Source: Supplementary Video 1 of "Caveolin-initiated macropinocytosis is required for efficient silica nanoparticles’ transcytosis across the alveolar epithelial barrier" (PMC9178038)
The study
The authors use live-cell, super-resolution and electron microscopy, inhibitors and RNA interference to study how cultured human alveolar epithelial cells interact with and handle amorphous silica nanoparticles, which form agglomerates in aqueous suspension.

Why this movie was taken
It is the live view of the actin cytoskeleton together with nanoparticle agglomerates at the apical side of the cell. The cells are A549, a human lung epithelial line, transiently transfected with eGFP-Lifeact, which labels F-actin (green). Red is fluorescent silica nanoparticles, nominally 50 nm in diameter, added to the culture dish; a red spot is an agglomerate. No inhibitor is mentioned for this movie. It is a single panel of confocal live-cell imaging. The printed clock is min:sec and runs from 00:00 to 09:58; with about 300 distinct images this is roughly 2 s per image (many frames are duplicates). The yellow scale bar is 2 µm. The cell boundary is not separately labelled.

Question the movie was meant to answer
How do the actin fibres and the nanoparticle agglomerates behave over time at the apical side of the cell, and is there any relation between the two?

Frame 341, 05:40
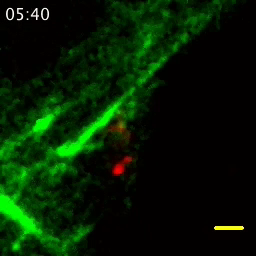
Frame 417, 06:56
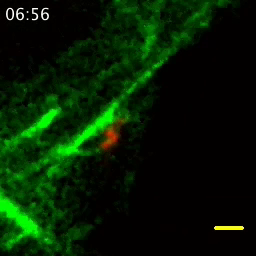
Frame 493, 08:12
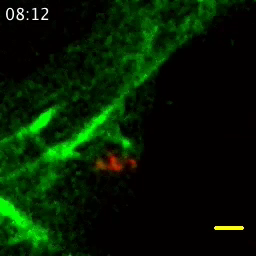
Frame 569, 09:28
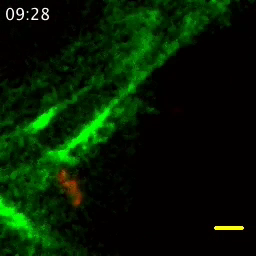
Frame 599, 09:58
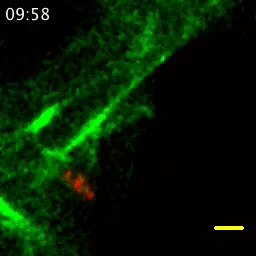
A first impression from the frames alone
Held silica carries an overlapping Lifeact signal that bright free silica lacks. Frames: lobes of the held agglomerate look mixed with Lifeact at 04:50, 05:40, 07:41, 08:49 and 09:40. The free clusters at 05:40 and 06:15 show silica signal alone although they look brighter. When a bright free cluster rescales the silica display (05:40, 07:41), the held agglomerate's Lifeact component becomes easier to see. The overlap persists late in the movie, when the silica is away from the dense bundles. Inference: simple bleed-through of silica fluorescence should affect the bright free clusters too, so they act as a rough internal control. A thin actin patch or sleeve could travel with the held silica and form part of the tether, even though no closed cup is resolved. Vertical stacking over faint cortex is the main alternative.

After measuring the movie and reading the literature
Captured silica carries extra actin-probe signal
In one lung cell, a clump of silica held by the cell carries extra green actin-probe signal that moves and turns with it, more than passing free clumps show; whether this is an actin coat, a membrane fold or partly colour leakage is not settled.

When a lung epithelial cell holds a clump of silica, is the green actin probe on the clump, or only near it? This can be asked of one agglomerate in one cell, and the decisive tests (raw channels, silica in unlabelled cells, a cytosol or membrane marker, a z-stack) are not available.

The reader's observation holds for part of its range. Beside the dense bundles, about frames 330-450, no separate signal can be measured, and two of the five cited frames, 341 and 462, are weak. From frame 485 on, once the clump has left the bundles, green inside it exceeds what the same pixels show without silica by about 25 units. The green-to-red ratio is 0.23-0.35 in 12 of 12 ten-frame blocks. None of 19 free passes exceeds 0.085, though two single detections reached 0.15 and 0.20. Because a bright free cluster dims the displayed red, free ratios are overestimates, and the control is conservative.

The green belongs to the clump rather than to fixed cortex. In four overlapping window pairs it left the old footprint and appeared in the new one, by 23-28 units against null spreads of 2-6. It follows the clump's orientation: 22 units in the true outline, 5 in the outline turned by 90 degrees.

Leakage is not fully closed. A nearly stationary tip of the same clump, over bare background, shows 0.13 and 0.11, more than free clusters, so perhaps 9-11 of the 25 units could be leakage. But the same tip rose to 0.30 in between at similar red, which a fixed leak cannot do, and the green halo is wider than that of free silica. Compression adds about one unit. Basal silica in Video 8 shows no excess with a measure that finds an injected one, so the finding does not extend to silica in general.

What is seen is a co-moving green excess. That it is filamentous actin, that the cell recruited it, or that it tethers the silica, is inference; a membrane fold with unbound probe would look the same.

The authors report bundles ahead of and behind agglomerates, actin-dependent uptake, close actin association in fixed cells, and actin drawn under the cup; not this overlap or the free-silica comparison. Actin-rich wraps around bacteria on lung epithelial cells and actin shells on compartments are known, so this is at most a new instance of a familiar behaviour.

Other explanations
1. Membrane fold or thicker cytoplasm with unbound probe around the silica (about 30%). For: green fills all lobes fairly evenly at frames 500-599. Against: nothing measured. No volume marker; not separable.
2. Silica bleed-through as the whole late signal (about 15%). For: late green follows silica shape; lobe ratios fairly even late; the stationary tip has 0.11-0.13; channel timing of this confocal movie is not given, so moving free clusters are an imperfect control. Against: 0 of 19 free passes above 0.085; slow free detections average 0.057; same-tip ratio changes 0.13 to 0.30 to 0.11 at similar red; wider green halo; no ghosts.
3. Static cortex above or below (under 5% for frames 485-599). Against: double differences, rotated-mask control. For frames 330-450 it cannot be excluded.
4. Ordinary cortex dragged along without new assembly: included in the best explanation; not separable from recruitment.
5. Video chroma crosstalk as the whole (under 3%): +1 unit in simulation.
6. Probe or debris adsorbed on long-held silica (about 5-7%): untested.

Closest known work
Nearest opened: PMC9178038 (source) - actin close to, and needed for, uptake of the same silica in the same cells. Left as new: a measured green excess that overlaps, moves and turns with one agglomerate and is absent from 19 free passes.
PMC5943596 (passages opened): actin-rich hooks and membrane wraps entrap segments of filamentous bacteria on lung epithelial cells; nearest geometry; differs in cargo and in receptor and effector signalling.
PMC5483015 (passages opened): actin shell around an endosomal compartment in MCF-10A cells, live and super-resolution; basal, nearly immobile, no particle cargo.
PMC2702172 (abstract and passages opened): virus particles colocalise with actin filaments early in infection, by immunofluorescence; not a travelling patch.
Search abstracts only: PMC7744523 (F-actin around phagosomes), PMC2518865 (virus particles carried along actin-rich protrusions).

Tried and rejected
- Plain ring comparison early in the movie: confounded by bundles; replaced by a same-pixel baseline.
- Early and middle 25-frame bins were mixed, several negative (-1 to -4 at frames 51-175, -13.5 at 426-450): baseline pixels held bundles; no claim made there.
- Double differences across the bundle position: -5.8, -13.7, +8.9; uninformative.
- Displaced ghosts of free clusters: none; isolated specks near (y,x) (37,234) and (103,172) stay in place.
- Codec crosstalk: +1 unit; injected 0.3 signal recovered.
- Frame duplication and green autoscaling: not found.
- Per-lobe proportionality: uneven at 465-500 (0.10-0.33), fairly even at 500-599; not decisive.
- Ratio rise 0.115 to 0.34 over frames 463-502: not claimed as recruitment; baseline includes a fibre.
- Leakage ceiling of 0.06 from free clusters alone: raised to 0.11-0.13 after the stationary-tip test.

